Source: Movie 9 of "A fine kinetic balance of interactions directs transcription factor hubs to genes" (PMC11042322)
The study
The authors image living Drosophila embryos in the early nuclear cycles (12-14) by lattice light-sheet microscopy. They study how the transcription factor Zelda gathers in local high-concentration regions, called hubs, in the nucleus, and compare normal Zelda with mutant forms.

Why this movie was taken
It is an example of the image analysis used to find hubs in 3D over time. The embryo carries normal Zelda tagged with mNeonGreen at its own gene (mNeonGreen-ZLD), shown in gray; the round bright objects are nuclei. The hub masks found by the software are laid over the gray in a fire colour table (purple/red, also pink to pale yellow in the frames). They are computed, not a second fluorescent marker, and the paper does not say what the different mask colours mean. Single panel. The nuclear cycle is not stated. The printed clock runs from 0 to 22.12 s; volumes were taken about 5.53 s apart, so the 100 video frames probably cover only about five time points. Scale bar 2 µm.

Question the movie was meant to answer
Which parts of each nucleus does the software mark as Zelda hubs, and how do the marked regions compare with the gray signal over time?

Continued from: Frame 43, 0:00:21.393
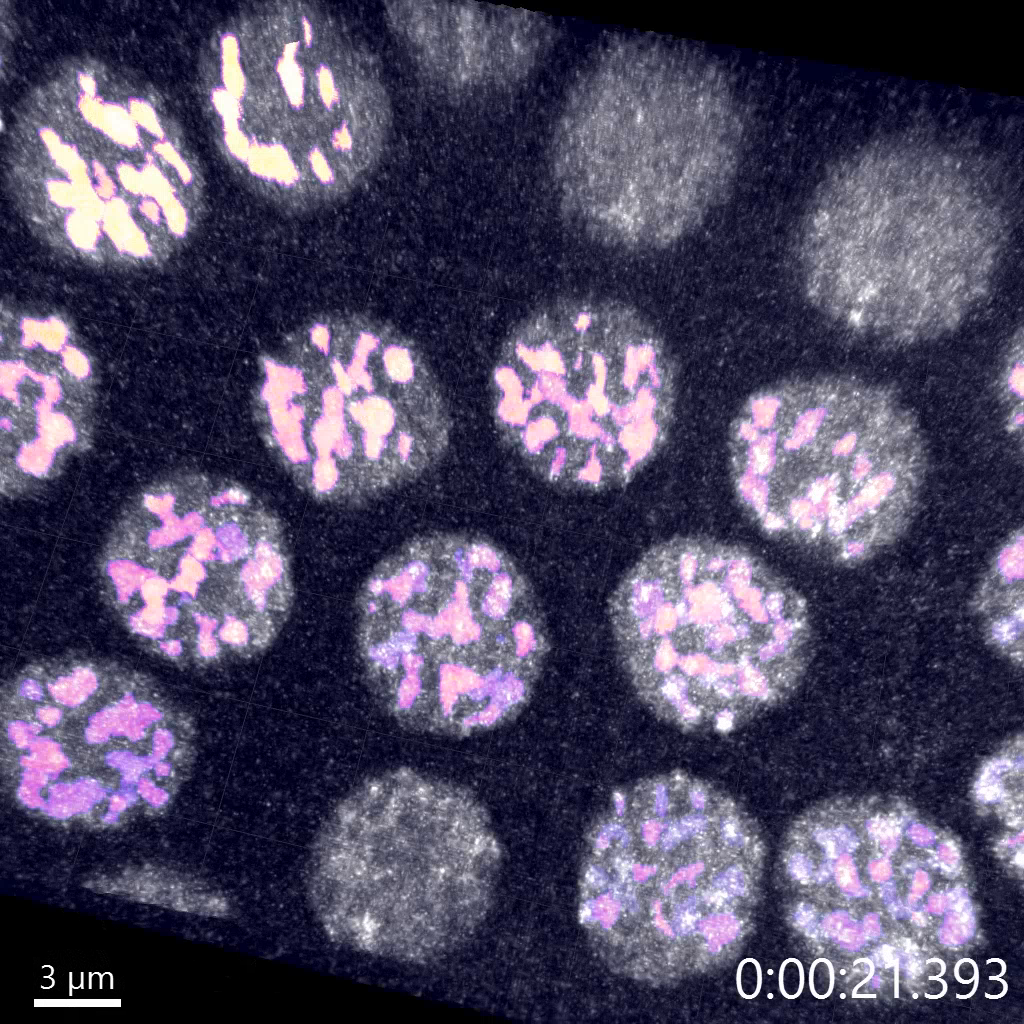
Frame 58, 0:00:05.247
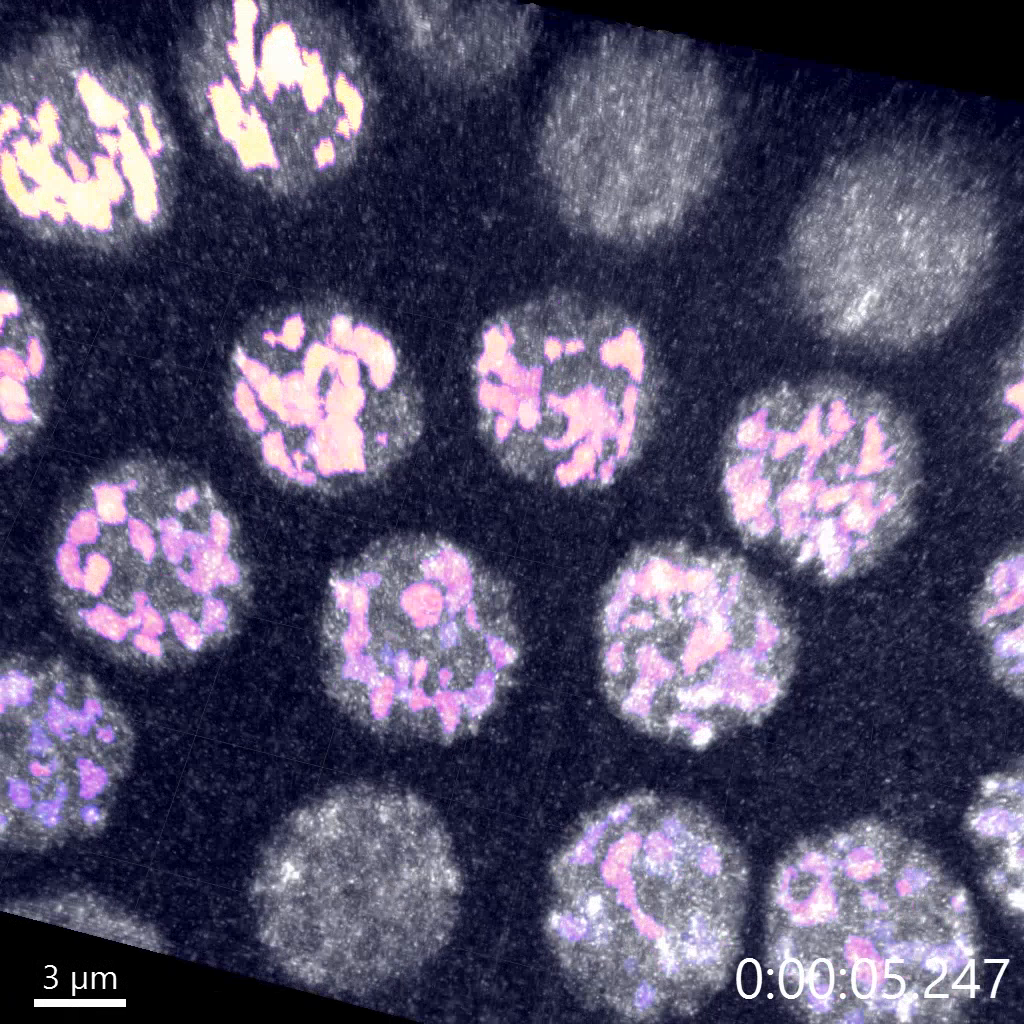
Zelda's marked enrichments rearrange between volumes while the nuclei stay in interphase. The clock is running backwards, so in biological time this interval reads from 5.2 to 21.4 s. The masks hold their pattern within each volume and change in steps near 5.5, 11 and 16.6 s, confirming the roughly 5.5 s sampling. One nucleus goes from curved peripheral patches around a clear centre, to scattered patches, to a partial ring, then to a joined central network.

The rebuilding is extensive: masks overlap by about 0.9 between views of one volume but only about a third across a step, little above the quarter expected when a mask is simply rotated. Nuclei without masks lose most of their gray pattern at the same steps, so thresholding alone is not the cause. Zelda exchange and chromatin motion could remodel hubs this quickly, but imaging noise also differs between volumes, so this is not a direct measure of turnover. Against that background, a compact focus recurs at the edge of one strongly labelled nucleus in all four volumes, supporting local enrichment lasting over 10 s. It looks unmarked in the third volume but adjoins or carries some mask in the others.

The same three nuclei remain unmasked throughout, consistent with exclusion. Mask shade grades only partly across the field, so its meaning stays open.

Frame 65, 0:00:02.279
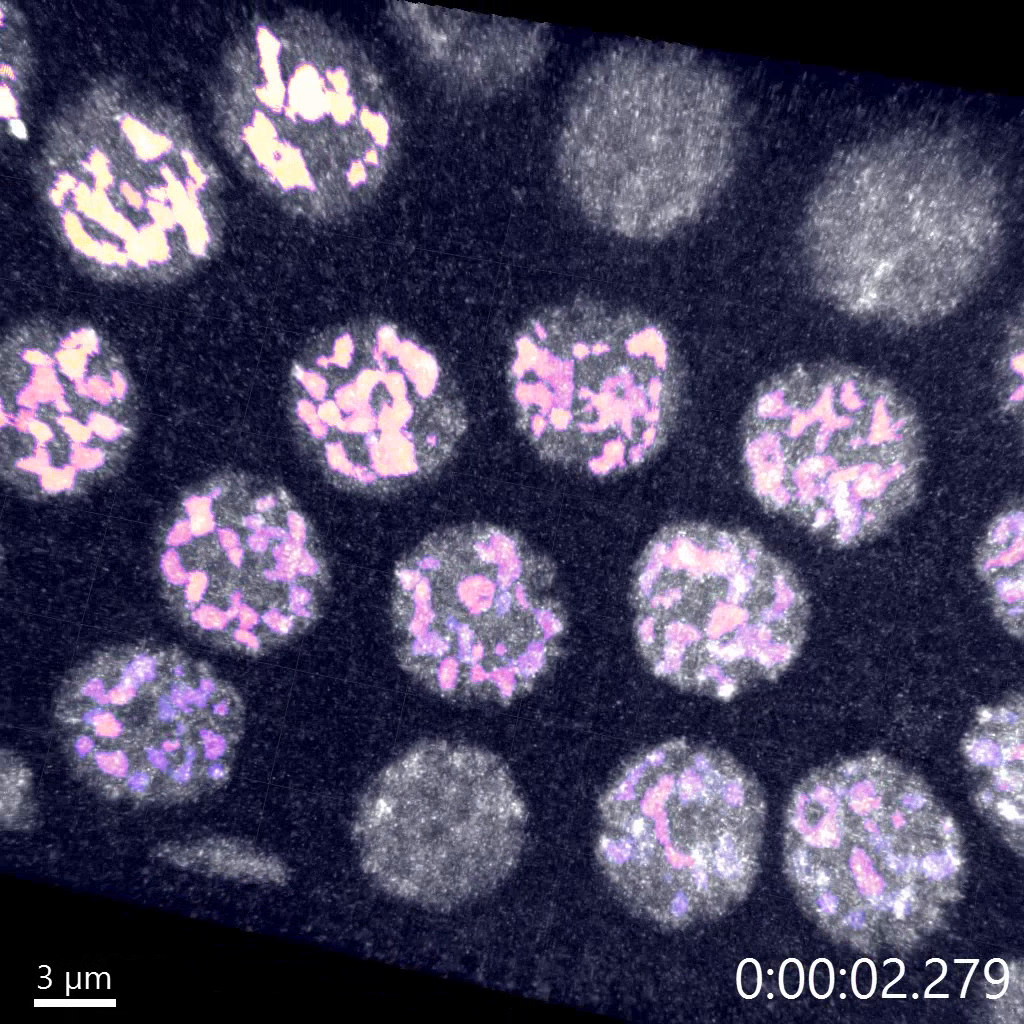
Zelda's hub pattern shows no change here, because the clock runs back to about zero, turns and reaches 2.28 s, all within the first volume. The masks keep their arrangement as the view widens, including one nucleus's curved peripheral patches around a clear centre and its neighbour's round patch. This is one snapshot of Zelda's distribution, not evidence of hub stability.

Masked area still does not simply follow total Zelda signal. Some dimmer nuclei carry broad, joined masks, while two strongly labelled ones seem to have scattered patches, although very bright signal whitens the overlay and may hide some of their masks. That fits detection by local contrast within each nucleus, so mask area should not be read as Zelda abundance.

Newly visible nuclear fragments at the volume's edge are unmasked, as are the three rounder nuclei near its borders. The software may reject incomplete nuclei, although those three look nearly whole. Mask shade also varies within single nuclei, and its meaning remains unresolved.

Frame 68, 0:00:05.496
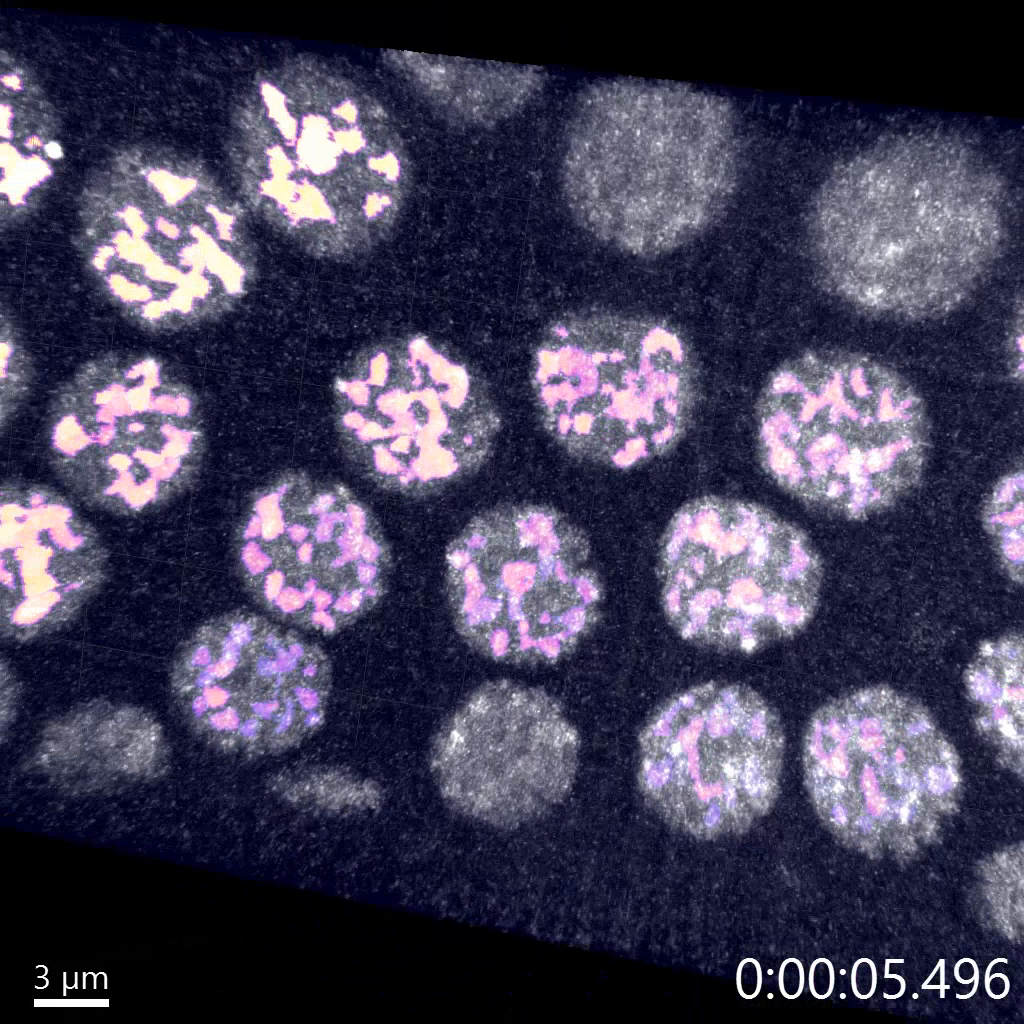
Zelda's distribution does not change here, because the clock runs only from 2.28 to 5.50 s, just short of the second volume. The nuclei remain in interphase, and the closer crowding of some neighbours comes from the tilting, widening view.

The tilt tests how connected the marked enrichments are. The round patch deep in one nucleus and the curved peripheral patches of its neighbour travel with their nuclei and keep their identity. In contrast, a ring-like mask in a strongly labelled nucleus loses its clear opening, so it is probably partly separate hubs overlapping in depth rather than Zelda encircling a compartment. Mask outlines in one view therefore overstate hub size and joining.

A newly visible nucleus with modest Zelda signal carries a broad mask, again suggesting local-contrast detection. More unmasked fragments appear at the margins, but a nearly whole unmasked nucleus sits beside masked ones, so sideways cropping alone cannot explain its exclusion; truncation in depth might.

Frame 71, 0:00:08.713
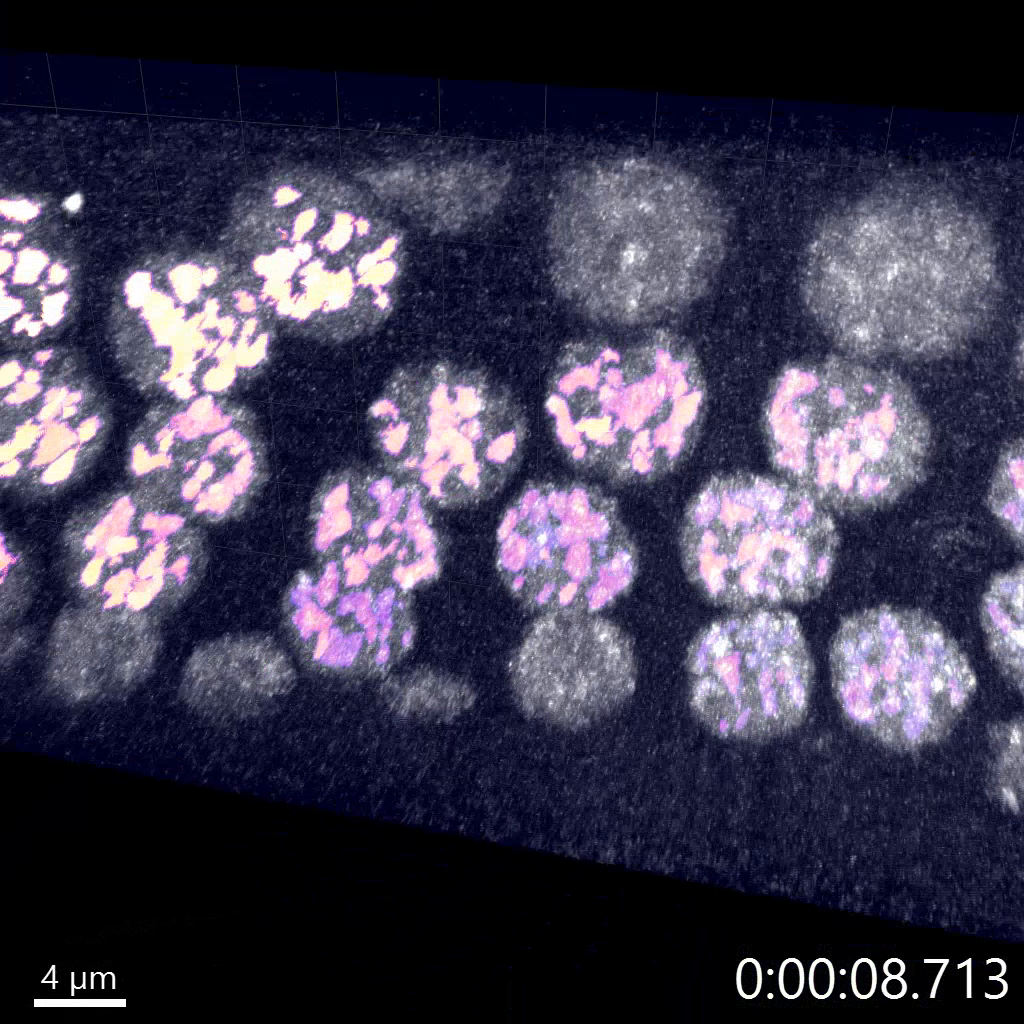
Zelda's marked enrichments are partly rebuilt in one step as the second volume appears, between 5.50 and 6.57 s. One nucleus goes from separate peripheral patches around a clear centre to more joined patches reaching inward, and a neighbour gains a curved arc along one side. Both seem to keep a few patches in place, so hub remodelling is probably partial. The masks then hold through 8.71 s despite similar tilting, so viewing angle alone cannot explain the step.

The gray signal changes too: a compact Zelda focus becomes obvious in an unmasked nucleus at the same step and persists through that volume. Zelda molecules may have gathered on local chromatin, or the site may have moved, though noise is possible. Its lack of a mask supports exclusion of that whole nucleus.

This replays the transition already seen in reverse, so it is not independent evidence of turnover. The nuclei remain in interphase, and their apparent contacts are overlap along the line of sight.

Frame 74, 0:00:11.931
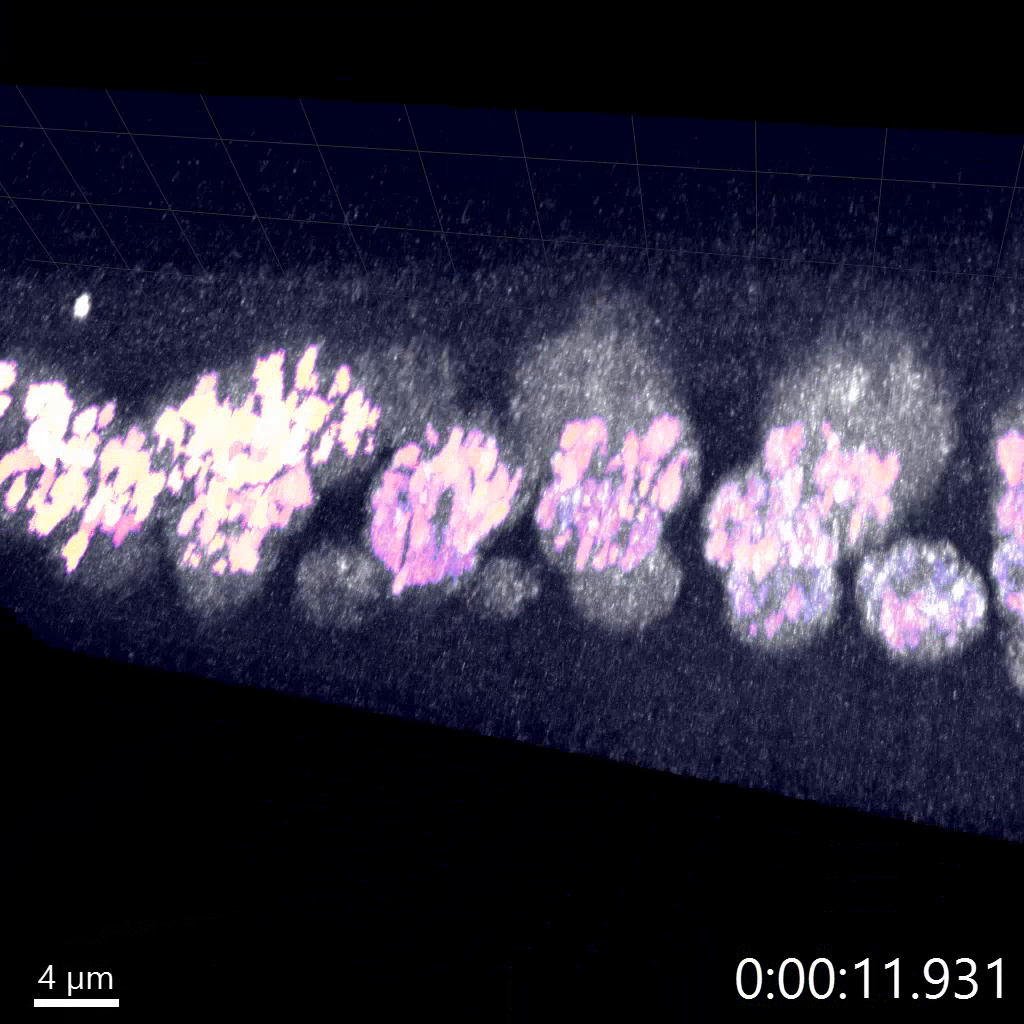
Zelda's enrichments probably change again as the third volume appears, between 10.86 and 11.93 s. Up to 10.86 s the masks are still the second volume's and only crowd together as the view tilts. The next frame brings a new arrangement, but with neighbouring nuclei now overlapping almost edge-on, individual hubs cannot be matched across the step.

The unmasked nuclei are easier to read. The compact Zelda focus that appeared with the second volume stays visible to 10.86 s and is then no longer obvious, while a bright cluster stands out in another large nucleus and a small focus in a marginal one. Zelda may gather at and leave local chromatin within seconds, although tilt, overlap and noise remain alternatives.

Edge-on, the masks lie at several depths and look drawn out along depth, so they probably inherit the axial blur and overstate hub volume. The nuclei remain in interphase, retaining their Zelda pool.

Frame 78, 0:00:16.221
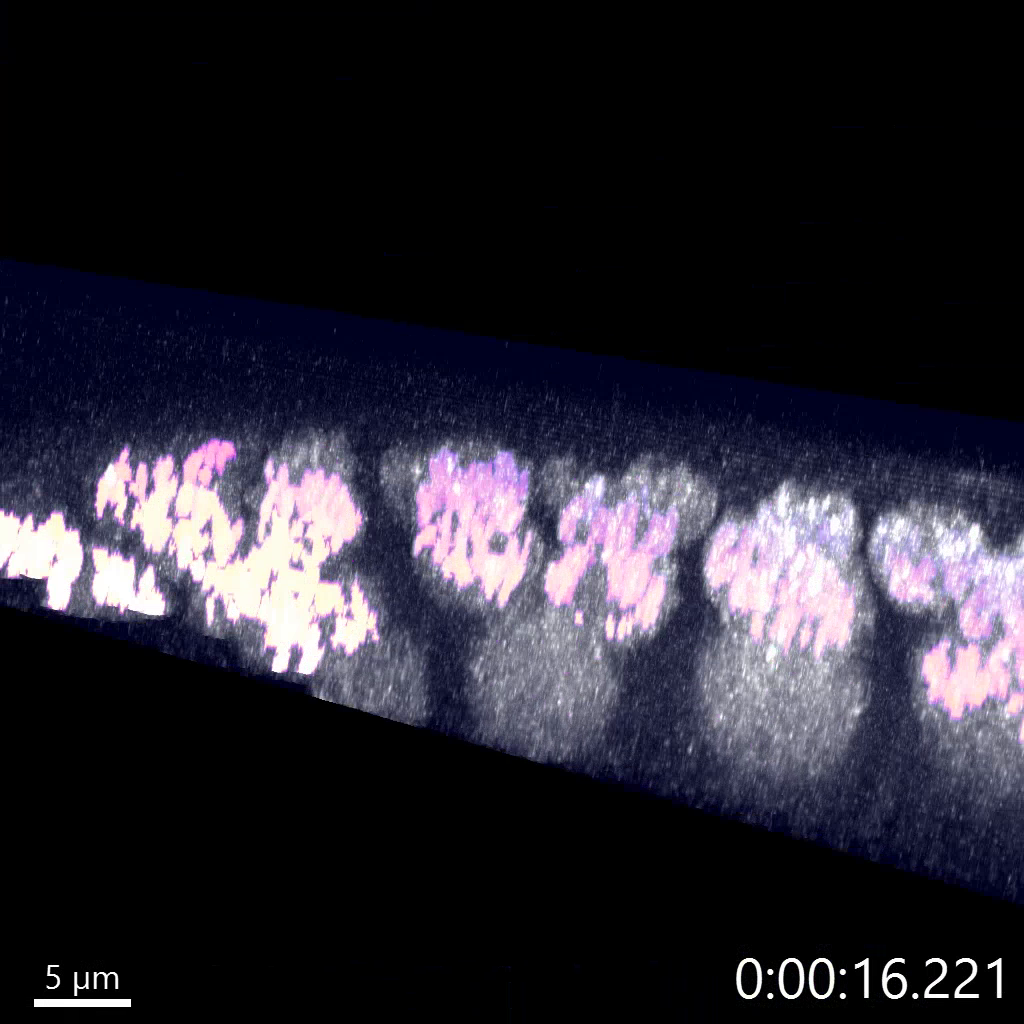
Zelda's hub pattern probably does not change here. The clock stays between 11.93 and 16.22 s, within the third volume, while the view swings through edge-on to the opposite tilt. The nuclei remain in interphase as a single layer with Zelda retained inside, and their crossing past one another is only a change of view.

This offers a useful control: the bright Zelda cluster in one large unmasked nucleus is much less obvious from the new side, although no new volume has appeared. Angle alone can therefore hide a focus, which weakens my earlier reading of the focus lost at 11.93 s as possible turnover. The small focus in a marginal nucleus stays traceable to 15.15 s, supporting a real local enrichment.

Some masks now end flat against the volume's cut face, so my suggestion that the software rejects incomplete nuclei cannot be a general rule. The large unmasked nuclei look nearly whole and granular, so their exclusion remains unexplained. Masks still look stretched along depth.

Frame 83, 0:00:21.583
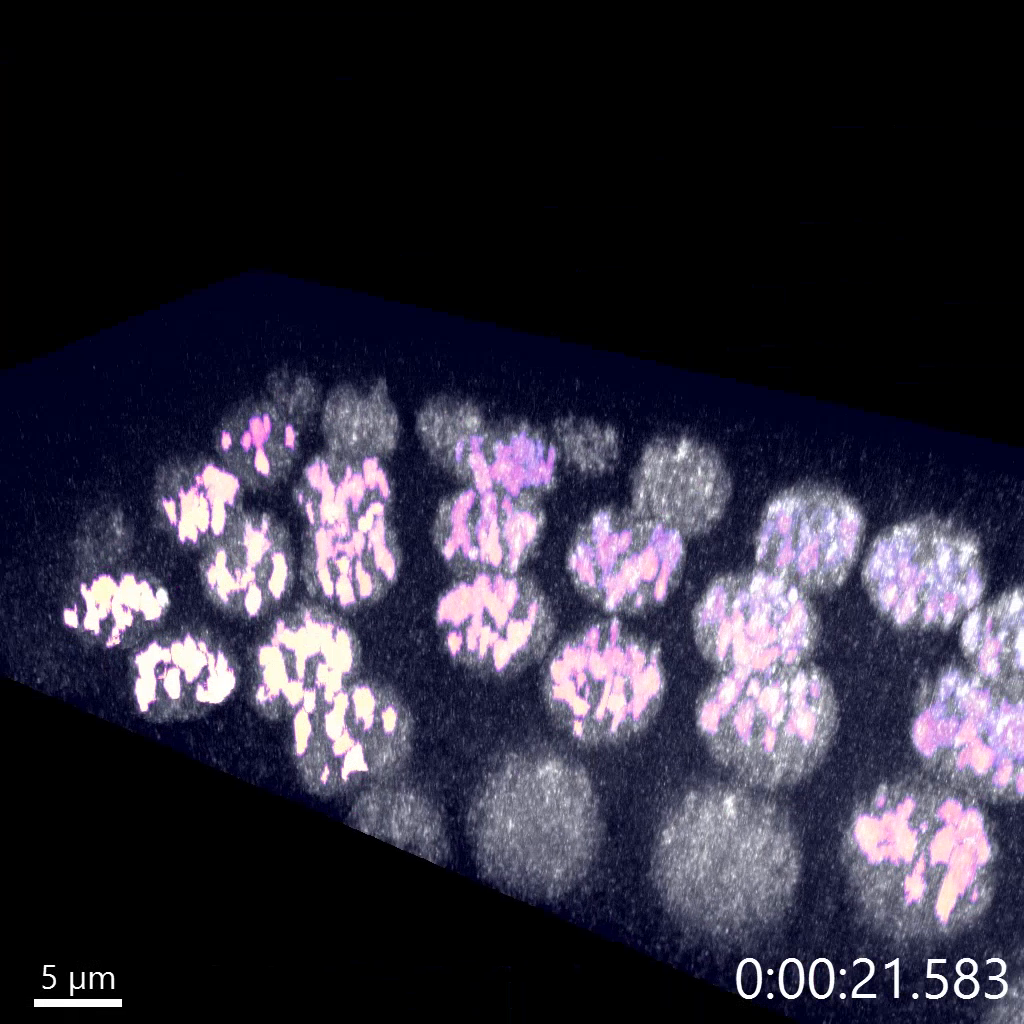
Zelda's marked enrichments are partly rebuilt once here, as the fourth volume appears between 16.22 and 17.29 s. A joined, curved mask in a nucleus at the field's far edge gives way to a few small patches, and crowded masks near the cut face resolve into separate ones. Tilt contributes, but similar tilting up to 21.58 s leaves the new arrangement intact, so viewing angle is not the whole explanation. Local exchange, chromatin motion or threshold noise could each cause the step.

A compact Zelda focus near the edge of one large unmasked nucleus becomes visible by 17.29 s and persists. Probably the same nucleus showed an edge focus in earlier views of both the third and fourth volumes, so overlap may have hidden it here and its appearance need not mean assembly. It is not the edge focus followed earlier, which belongs to a strongly labelled nucleus that carries masks.

As the nuclei separate, several show masks concentrated on one side, leaving Zelda-containing nucleoplasm unmarked on the other. Polarised (Rabl) chromosome organisation, known in these embryos, could contribute, but so could depth-dependent detection. The nuclei remain in interphase.

